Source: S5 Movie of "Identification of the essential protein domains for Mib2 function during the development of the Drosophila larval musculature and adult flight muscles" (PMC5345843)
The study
The authors examine what Mib2, a muscle-associated E3 ubiquitin ligase, and its separate protein domains do in Drosophila embryonic and adult muscles. They use deletion constructs and new mib2 alleles, and film muscles in intact living pupae.

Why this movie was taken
It is one of a set comparing control and mib2 mutant pupae. This pupa is trans-heterozygous, mib2S1259/mib2S1456: one allele has a missense mutation in the first MIB domain, the other in the second RING finger. Mhc-tau::GFP labels muscles; tinC*-GFP is active in the dorsal vessel (heart). Single grayscale panel, dorsal or dorsolateral view, anterior apparently left as in the companion control movie. Arrowheads, where present, mark larval thoracic muscles that serve as templates for the dorsal longitudinal flight muscles (DLMs). Confocal stacks at 22°C, acquired every 5 min; the file may show fewer. Printed clock -2 to 62 h; 0 is the onset of abdominal compaction. Scale bar 100 µm.

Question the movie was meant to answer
What happens to the larval DLM templates and other muscles during metamorphosis in this mutant, and when?

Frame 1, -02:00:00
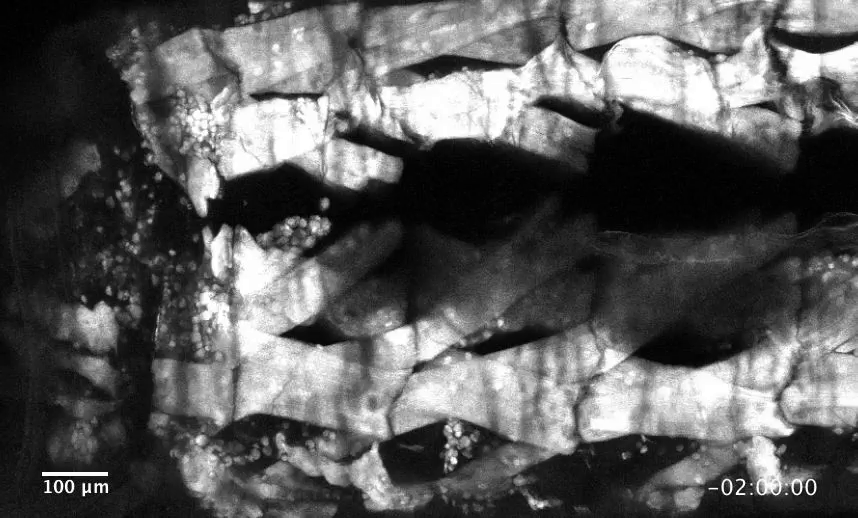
Before abdominal compaction, this mutant animal still carries most of its larval abdominal musculature. Each larval muscle is a multinucleate fibre, anchored at its ends to tendon cells in the epidermis. Mhc-tau::GFP shows broad fibres in segmental series, meeting end to end at dark attachment borders, with no general detachment or rounding up.

In normal metamorphosis, most larval muscles are broken down, those of the head and thorax early and many abdominal ones later. A few thoracic fibres are spared: myoblasts fuse with them, and they split to form the DLMs. Some abdominal muscles also persist into the pupa. Mib2 is known to maintain muscle integrity in embryos. Here each allele damages a different domain, so the movie asks whether the templates and other persistent muscles survive without fully functional Mib2.

Toward the anterior, remodelling seems to have begun. Fibres there are sparse and irregular, among many small, rounded GFP-positive bodies, probably muscle fragments or blood cells that have engulfed them, though this one frame cannot tell. The templates cannot yet be identified with confidence. Fine, roughly parallel strands near the dorsal midline are probably the dorsal vessel, marked by tinC*-GFP; one still image cannot show whether it is beating.

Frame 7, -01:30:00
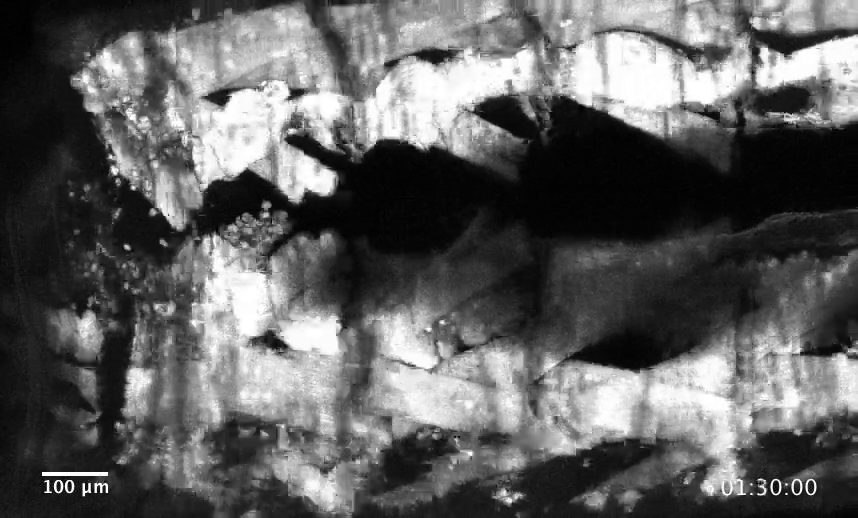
The anterior abdomen draws forward and shortens, while its larval muscles remain anchored. The muscle field first drifts gently toward the head, then shifts most in the last ten minutes, roughly 100 µm in all at some fibre ends. The front margin of the abdominal muscles moves less, so the most anterior dorsal fibres now span a shorter distance; segments farther back keep about the same length. This is probably muscle contraction, perhaps a transient episode before sustained compaction. Passive tissue movement or slight rotation could also contribute, and the latest frame's blockiness blurs the attachment borders.

The fibres still form continuous segmental series without rounding up or breaking apart, so I see no mutant-specific degeneration yet. The rounded bodies near the dorsal midline stay clustered and travel with the abdomen, suggesting lodged or adherent cells or fragments rather than freely circulating ones. The flight-muscle templates remain unresolved.

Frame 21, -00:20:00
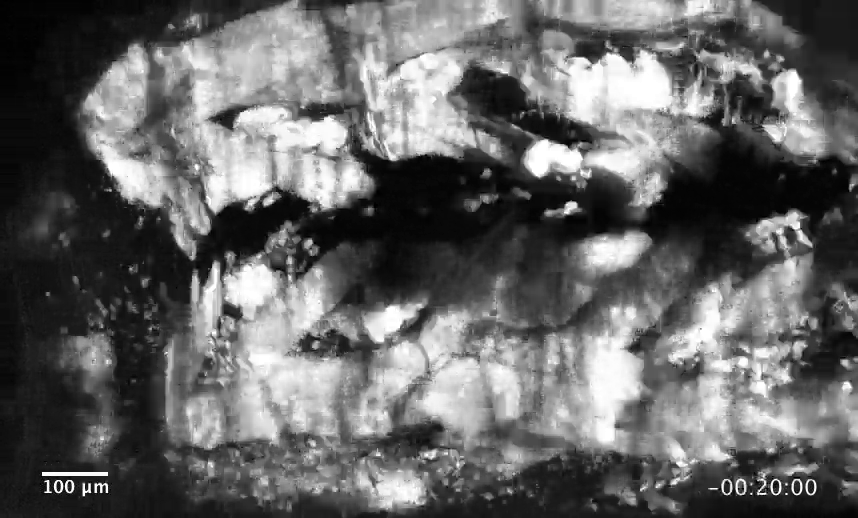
The abdomen shortens abruptly after a quieter hour, probably because its remaining larval muscles contract. Until about -00:30 the segmental borders hold nearly still. Within the next ten minutes it is squeezed from both ends: posterior segments are pulled forward, bringing the rear of the muscle field into view, while the front margin on one side retreats about 80-90 µm tailward and the other side barely moves. In normal pupae, sustained compression of the posterior abdomen opens the ecdysis sequence, and one-sided contraction waves then press haemolymph forward until the head everts (PMC8331185). The uneven shortening fits that programme, though frames ten minutes apart cannot resolve single contractions.

Remodelling also advanced before this pull. The most anterior dorsal fibres narrowed into separate, tapered spindles, and thin strands appeared at some segment borders, suggesting attachments under strain or partly releasing. Bright posterior clumps could be contracted or detached fibres, so muscle continuity no longer clearly holds there. Normal dorsal external oblique muscles also lose their shape shortly before head eversion (PMC4855724), so none of this need reflect Mib2 loss. The flight-muscle templates remain unidentified.

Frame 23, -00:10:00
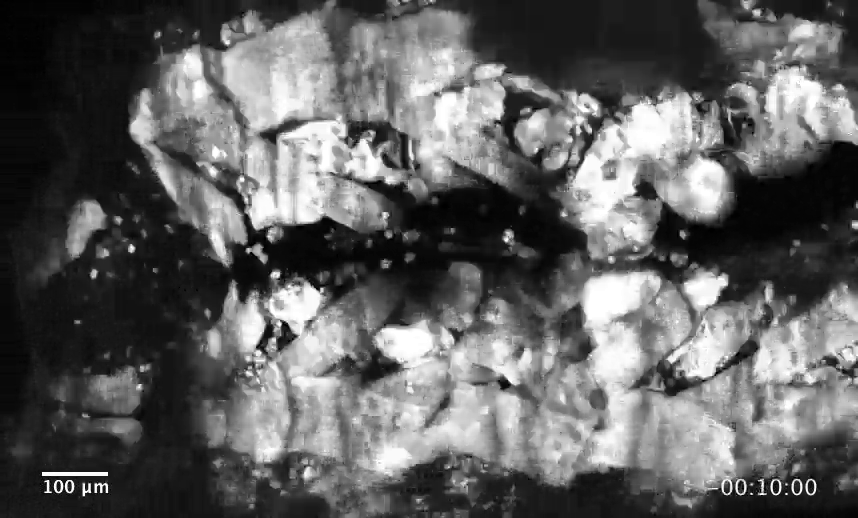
The abdomen now compacts along its whole front: the anterior muscle margin retreats about 60-80 µm toward the tail on both sides, whereas ten minutes ago mainly one side gave way. Contraction of the remaining larval muscles probably drives this, and in normal pupae such squeezing pushes haemolymph forward for head eversion, which is not visible here.

Posterior dorsal fibres are now thick, blunt masses, including one smooth bulb beside the midline. This strengthens the case for strong contraction or local loss of anchorage, although a buckled fibre seen end-on could look the same. In normal pupae, dorsal external oblique muscles begin to disintegrate before head eversion (PMC4855724), so such shapes are not in themselves a mutant defect. Anterior lateral fibres still form recognisable segmental blocks, so breakdown is not general.

Small rounded bodies are now scattered along the midline, weakening my earlier view that they were lodged; haemolymph displacement may be dispersing some of them. Ahead of the abdomen, a few short thoracic fibres are more distinct, probably through a change in depth. They could include flight-muscle templates, but their identity and any effect of Mib2 loss remain unproven.

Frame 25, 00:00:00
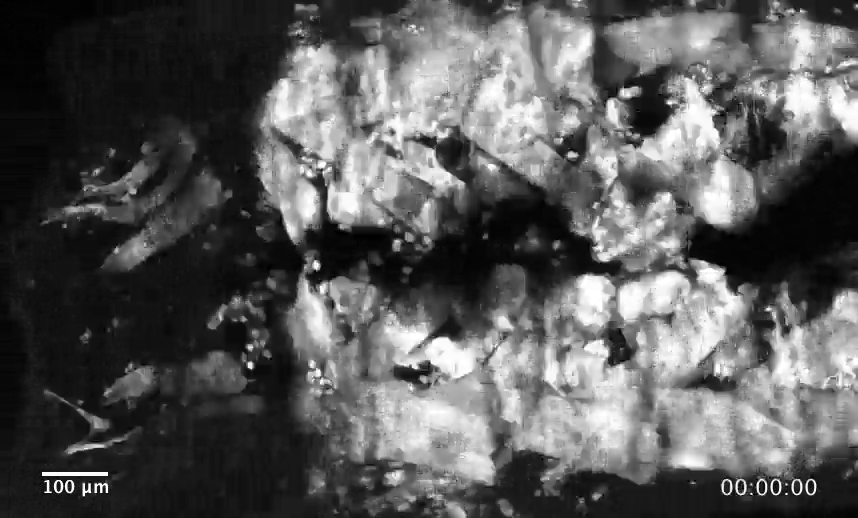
The abdomen now compacts in earnest. Its anterior muscle margin retreats roughly 120 µm near the midline and almost 200 µm laterally, while the smooth posterior bulb shifts only about 35 µm, so the abdomen shortens mainly from the front rather than sliding back as a whole. Contraction of surviving larval fibres is probably the motor. The foremost dorsal fibres remain elongated and move with the margin, suggesting that enough of them stay anchored to transmit force despite impaired Mib2.

The retreat leaves a sparsely muscled thorax in which several separate fibres are now distinct. On one side, about three lie obliquely. In normal pupae, three larval oblique muscles per side become DLM templates, so these are plausible candidates, though shape alone cannot confirm that. On the other side, short fibres and thin, branched strands could be remodelling or degenerating muscle. Rounded bodies scatter between thorax and abdomen, perhaps carried by displaced haemolymph. No template loss can yet be claimed.

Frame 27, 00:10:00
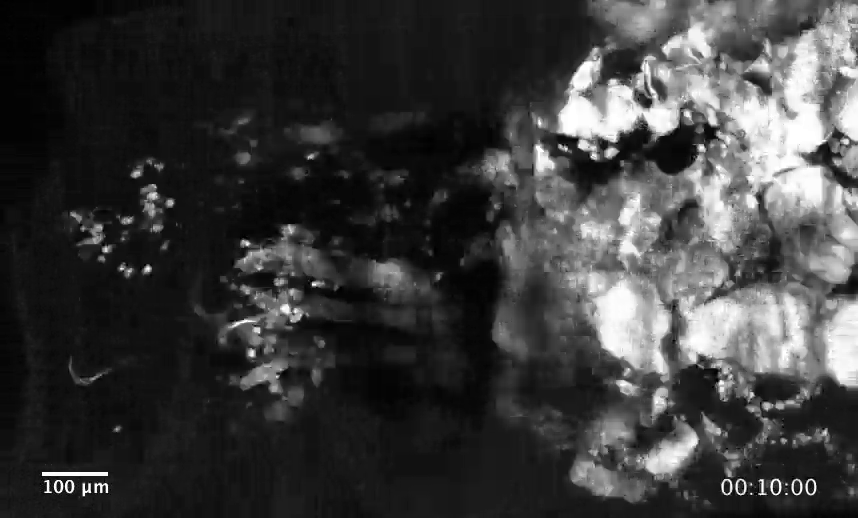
The pupa makes its largest movement so far, probably the one that everts the head. The anterior margin of the abdominal muscles retreats roughly 300-350 µm in ten minutes and the whole thorax comes into view behind it. A separate compartment now lies headward of the thorax, across a narrow boundary, and already holds a group of rounded bodies; it keeps this position afterwards only if the body has truly been remodelled. In normal pupae, head eversion is a rapid muscle-driven movement that compresses the abdomen and shifts it tailward (PMC4855724), so the compartment is probably the everting head, although its outline is faint. Posterior fibres are crowded, thick blocks with rounded ends, fitting extreme shortening or buckling.

The newly exposed thorax holds a few faint, roughly parallel longitudinal fibres, bordered toward the head by many small rounded bodies. These are plausible DLM templates. The oblique fibres I proposed earlier cannot be followed through the jump, but in the companion control the labelled templates lie obliquely before this movement and more longitudinally after it, so they are probably the same muscles carried into place. Nothing suggests degeneration. The rounded bodies could be haemocytes or muscle fragments, swept along by haemolymph.

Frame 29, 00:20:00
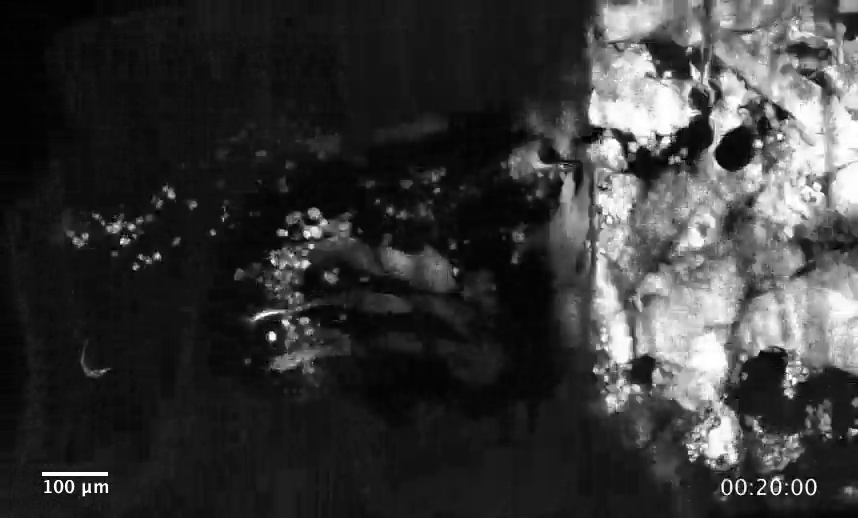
Abdominal compaction continues but slows. A dark oval gap between the abdominal muscles shifts about 90 µm tailward, against the roughly 300-350 µm retreat of the anterior margin in the previous interval. The larval fibres stay packed in broad, blunt, grainy blocks, consistent with sustained shortening or crowding; their attachments cannot be judged. The margin now looks unusually straight. It could be a segment border or cuticle fold, but muscle signal continues dimly ahead of it, so a brightness step between imaged regions may exaggerate the edge.

In the thorax, about three roughly parallel longitudinal fibres persist, sharper and shifted only about 45 µm tailward. Their survival as a set through this movement strengthens the case that they are DLM templates on one side, spared from early larval muscle breakdown, so impaired Mib2 has not visibly destroyed them yet. Rounded bodies cluster at their anterior ends and partly rearrange, as expected of haemocytes or fragments in moving haemolymph. The compartment ahead of the thorax keeps its place and its group of bodies, which supports reading it as the newly everted head.

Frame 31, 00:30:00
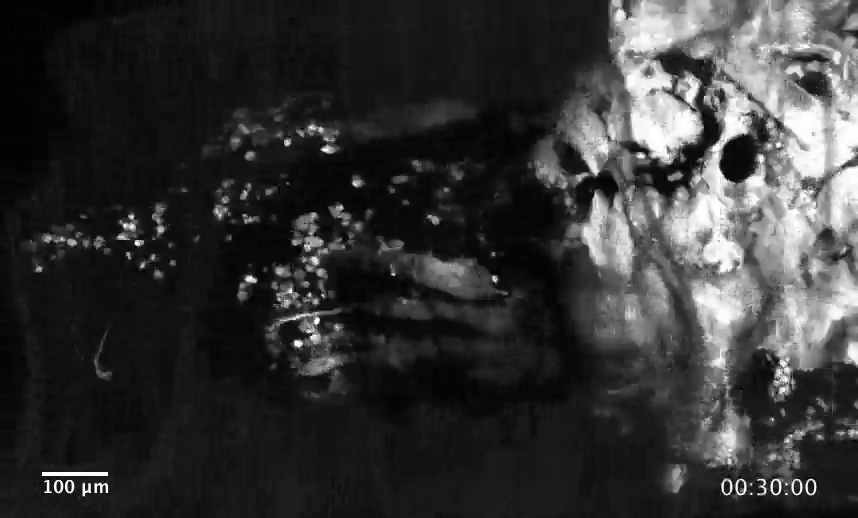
The abdomen has nearly stopped compacting for the moment: the dark oval gap between its muscles shifts only about 10 µm, against roughly 90 µm in the previous interval. The foremost abdominal fibres, which looked like one block, now separate into tapered spindles and bands with dark borders between them. This could be partial relaxation, but movement or changed depth could also reveal them. The abdominal margin is now irregular, so the earlier straight edge was probably largely a brightness step.

The leading rounded bodies spread roughly 50 µm headward inside the compartment that is probably the everted head, while the thoracic fibres shift about 30-60 µm tailward. These opposite movements support free bodies carried by haemolymph that the compacting abdomen pushes forward. More bodies now also appear on the opposite side of the thorax.

The candidate DLM templates persist as roughly parallel fibres, the most dorsal one clearer and apparently longer. A faint band across the midline may include their counterparts. No Mib2-dependent loss is evident.

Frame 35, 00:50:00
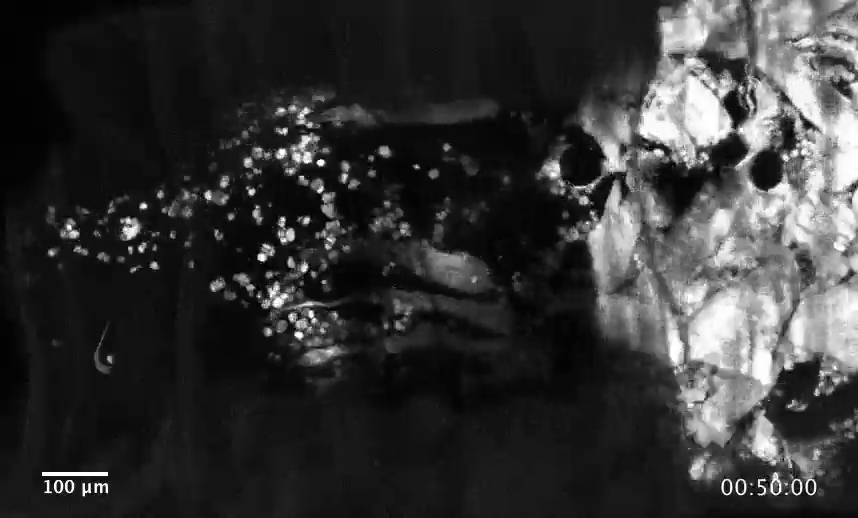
The abdomen resumes slow compaction. The round gap beside the midline moves about 35 µm tailward in twenty minutes, at a steady pace, while the thoracic fibres barely shift, so this is regional shortening and not whole-animal drift. Lateral abdominal muscles form broad blocks divided by dark seams, probably segment or fibre borders. The bright midline bulb gives way to dimmer, grainy tissue, which could mean relaxation, movement in depth or early breakdown.

In the thorax, the candidate DLM templates sharpen into separate longitudinal fibres. A long fibre on the opposite side also becomes distinct, supporting the idea that counterparts persist there. Both sides therefore retain template-like fibres despite impaired Mib2, though splitting and myoblast fusion are not visible.

Rounded bodies now fill the thorax and form a continuous stream through the narrow waist into the headward compartment. Bodies in both places increase in number, although the leading edge no longer advances. A stream through a waist is what an open neck between thorax and everted head would give, with haemolymph carrying the bodies; some may simply be entering the imaged depth.

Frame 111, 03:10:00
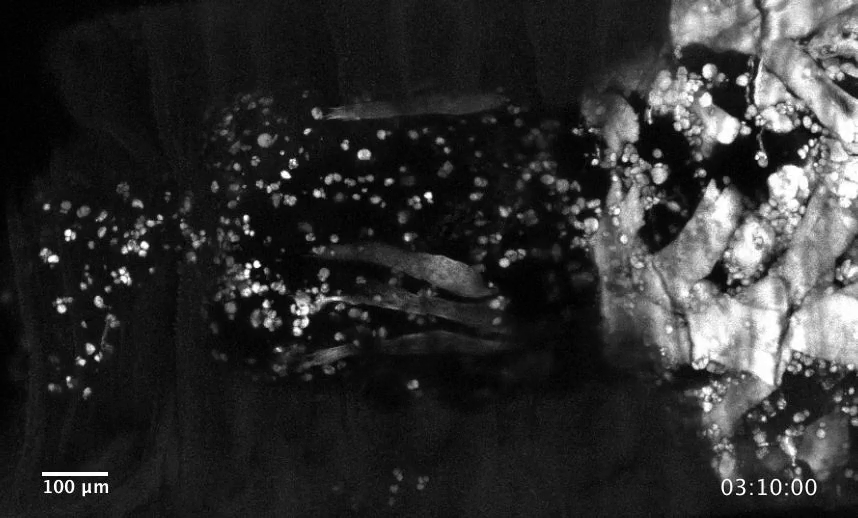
Selected larval muscles in the anterior abdomen are now breaking down, while the flight-muscle templates are spared. Near the midline, broad fibres give way by 02:00 to separate fibres around a widening dark gap. By 03:00 some end in pointed or ragged free tips, suggesting lost attachments, and one across the midline crumbles further into rounded bodies by 03:10. These are probably muscle fragments (sarcolytes) and haemocytes engulfing them. Neighbouring fibres remain intact. Larval abdominal muscles also die in normal pupae, so this breakdown cannot yet be blamed on impaired Mib2.

The authors' arrowheads at 03:00 confirm the longitudinal thoracic fibres as DLM templates, three on one side and one visible on the other. All stay in place and unbroken, though bodies crowd their anterior ends; splitting is not evident.

The abdominal front now holds nearly still, so compaction has largely ended. Rounded bodies disperse through the thorax and beyond a narrow waist headward, possibly into the everted head, probably carried by haemolymph.

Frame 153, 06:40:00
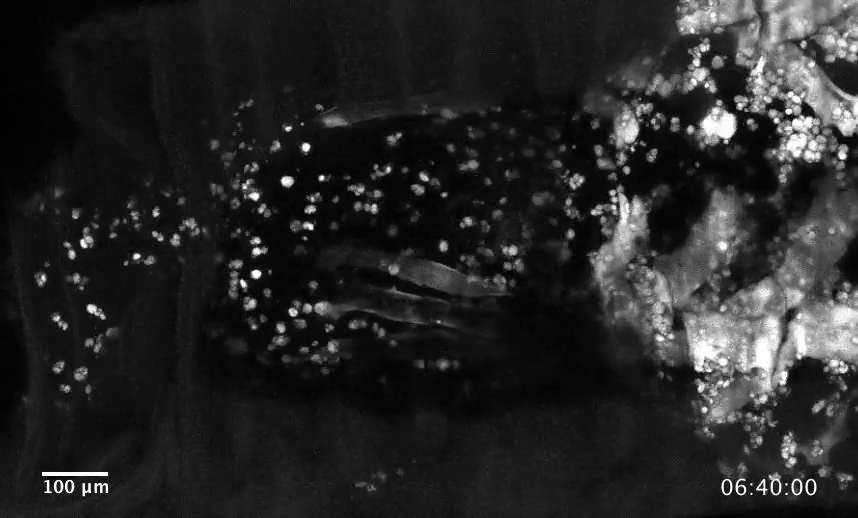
Breakdown of the anterior abdominal larval muscles now spreads from fibre to fibre. Detached, rounded muscle masses near the midline turn into berry-like clusters of small bodies, mostly between 03:40 and 05:00, and the clusters then loosen. The foremost fibres of the two sides, whose tips were already free and facing each other across the midline, draw back, and one rounds into a small stub; another stub contracts to a compact ball. This stepwise loss suggests fibres detach, round up and fragment, with haemocytes probably engulfing the pieces. The lobed bodies fit phagocytes packed with debris, but no haemocyte marker is present. Neighbouring lateral blocks still meet at their segment borders, so destruction remains selective. Normal pupae also lose larval muscles, so Mib2 loss need not be the cause.

In the thorax, the middle DLM template begins to split lengthwise. Its two bright edges move apart from about 27 µm at 04:50 to about 40 µm at 06:40, with a darker core between them. The companion control shows the same widening in these hours, so this first step of DLM formation runs despite impaired Mib2. The other templates stay unbroken but look dimmer by 06:40, the outermost especially; abdominal muscles fade too, so changed depth is likely. Thoracic bodies shuffle locally, without sustained flow.

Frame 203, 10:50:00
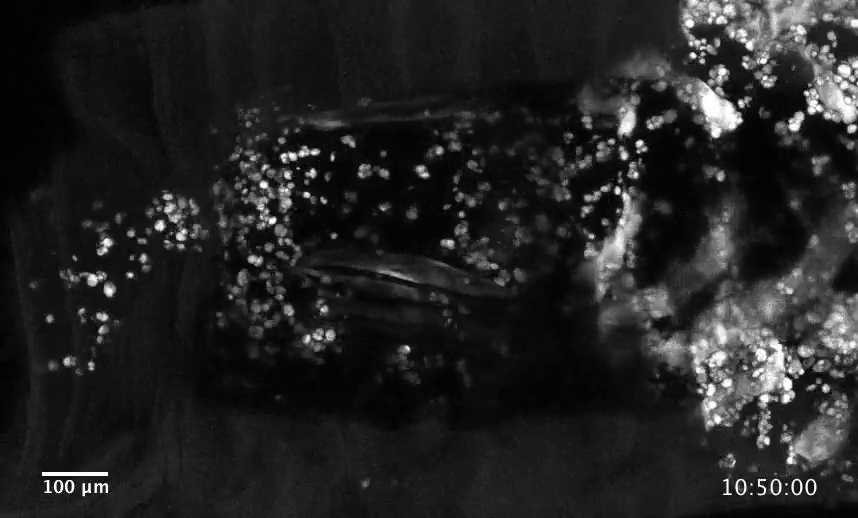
The middle DLM template completes a visible split, so early flight-muscle formation proceeds with impaired Mib2. Its two strands stand about 50 µm apart by 08:40-09:10. The inner strand then runs beside the most dorsal template, so the two clearest fibres at 10:50 are that template and one product of the split; the other strand fades and drifts toward them. The true outermost template can hardly be seen after about 09:00. The opposite fibre also shows two parallel lines, consistent with splitting there. The companion control splits its templates in the same hours. Myoblast fusion cannot be seen with this marker.

Breakdown of the larval muscles reaches the lateral abdominal blocks that were intact at 06:40. They still met at a sharp segment border at 08:40, but became granular from about 09:20. By 10:50 the foremost is largely a mass of rounded bodies and the border is gone. The fibre seems to fragment where it lies, with haemocytes probably engulfing the pieces. In normal pupae, the more lateral dorsal external muscles die some 5-10 h after head eversion (PMC4855724), so this is on schedule. Several midline stubs persist, though thinner or dimmer.

Rounded bodies gather in the anterior thorax and beside the narrow waist, probably through haemolymph movement or haemocyte migration and adhesion.

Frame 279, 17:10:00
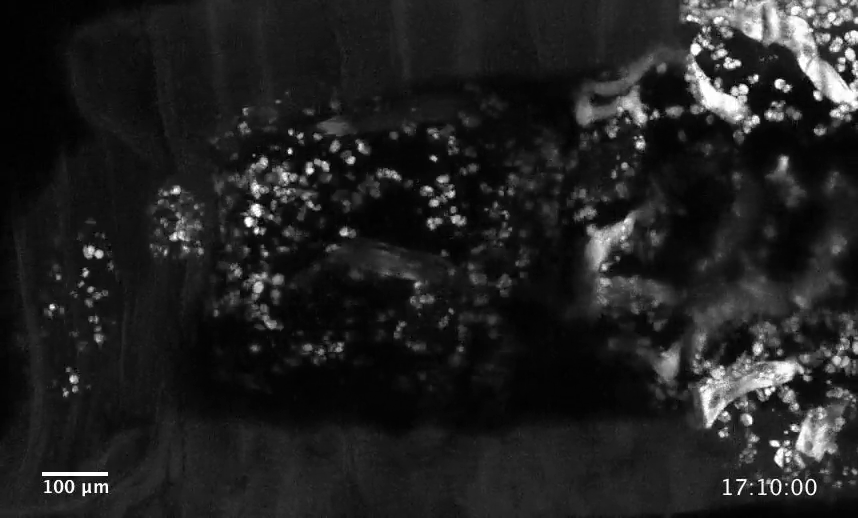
The split flight-muscle templates draw together and compact. The lateral strand fades by about 12:00, a slit runs along the border of the dorsal template, perhaps the start of its own split, and the remaining strands merge into one band by 13:00. The band shortens from roughly 300 µm to 190 µm, mostly between 14:00 and 15:40, leaving a dim band with faint longitudinal streaks. The opposite fibre also fades to a short remnant. This is probably normal compaction: DLM myotubes attach to tendon cells and then shorten until about 30 h after puparium formation at standard temperature (PMC6453563), and the companion control shows a similarly short, streaked band at the same clock. Fading could reflect loss of larval myofibrils or depth; I see no fragmentation.

In the abdomen, breakdown gives way to clearance. The bodies covering the lateral blocks thin out, exposing a smooth, sharp-edged fibre, probably a persistent internal oblique muscle beneath or beside the destroyed external ones; in normal pupae the deeper internal oblique muscles are spared (PMC4855724). Near the midline, one stub loses its thin tail and shortens, while another fades. Rounded bodies beyond the waist decrease somewhat, but a compact cluster stays beside it, perhaps adherent haemocytes.

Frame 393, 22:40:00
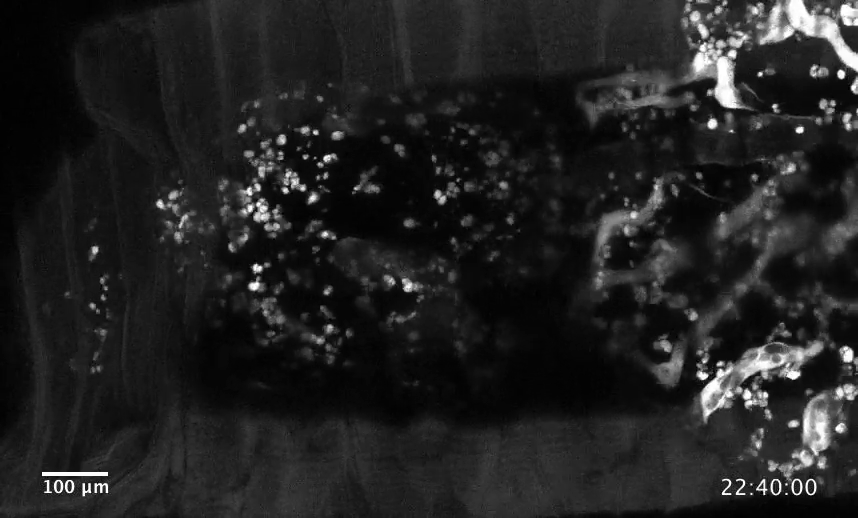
The marked flight-muscle templates persist without breaking into pieces, but lose visible fibre structure. Arrowheads identify one on each side at 18:00. The clearer one changes from a streaked band to a dim, smoother, rounded mass by 22:40, while its counterpart becomes almost indistinguishable from background. Larval myofibril dismantling and myoblast fusion could produce this in normal pupae; degeneration from impaired Mib2 or a depth change remains possible.

In the abdomen, debris thins around surviving muscles, and remodelling shows within them. One lateral fibre develops a row of dark, rounded spaces by 21:00, probably nuclei or vacuoles excluding tau-GFP. Across the midline, a bright fibre's tapered end becomes blunt and bent after 21:00, with fine trailing threads, suggesting partial detachment or retraction. The midline stub becomes thinner and longer, so its earlier shortening may have been a change in depth.

A faint tube about 60-70 µm wide emerges along the midline from 19:30, probably the dorsal vessel coming into view as overlying tissue clears.

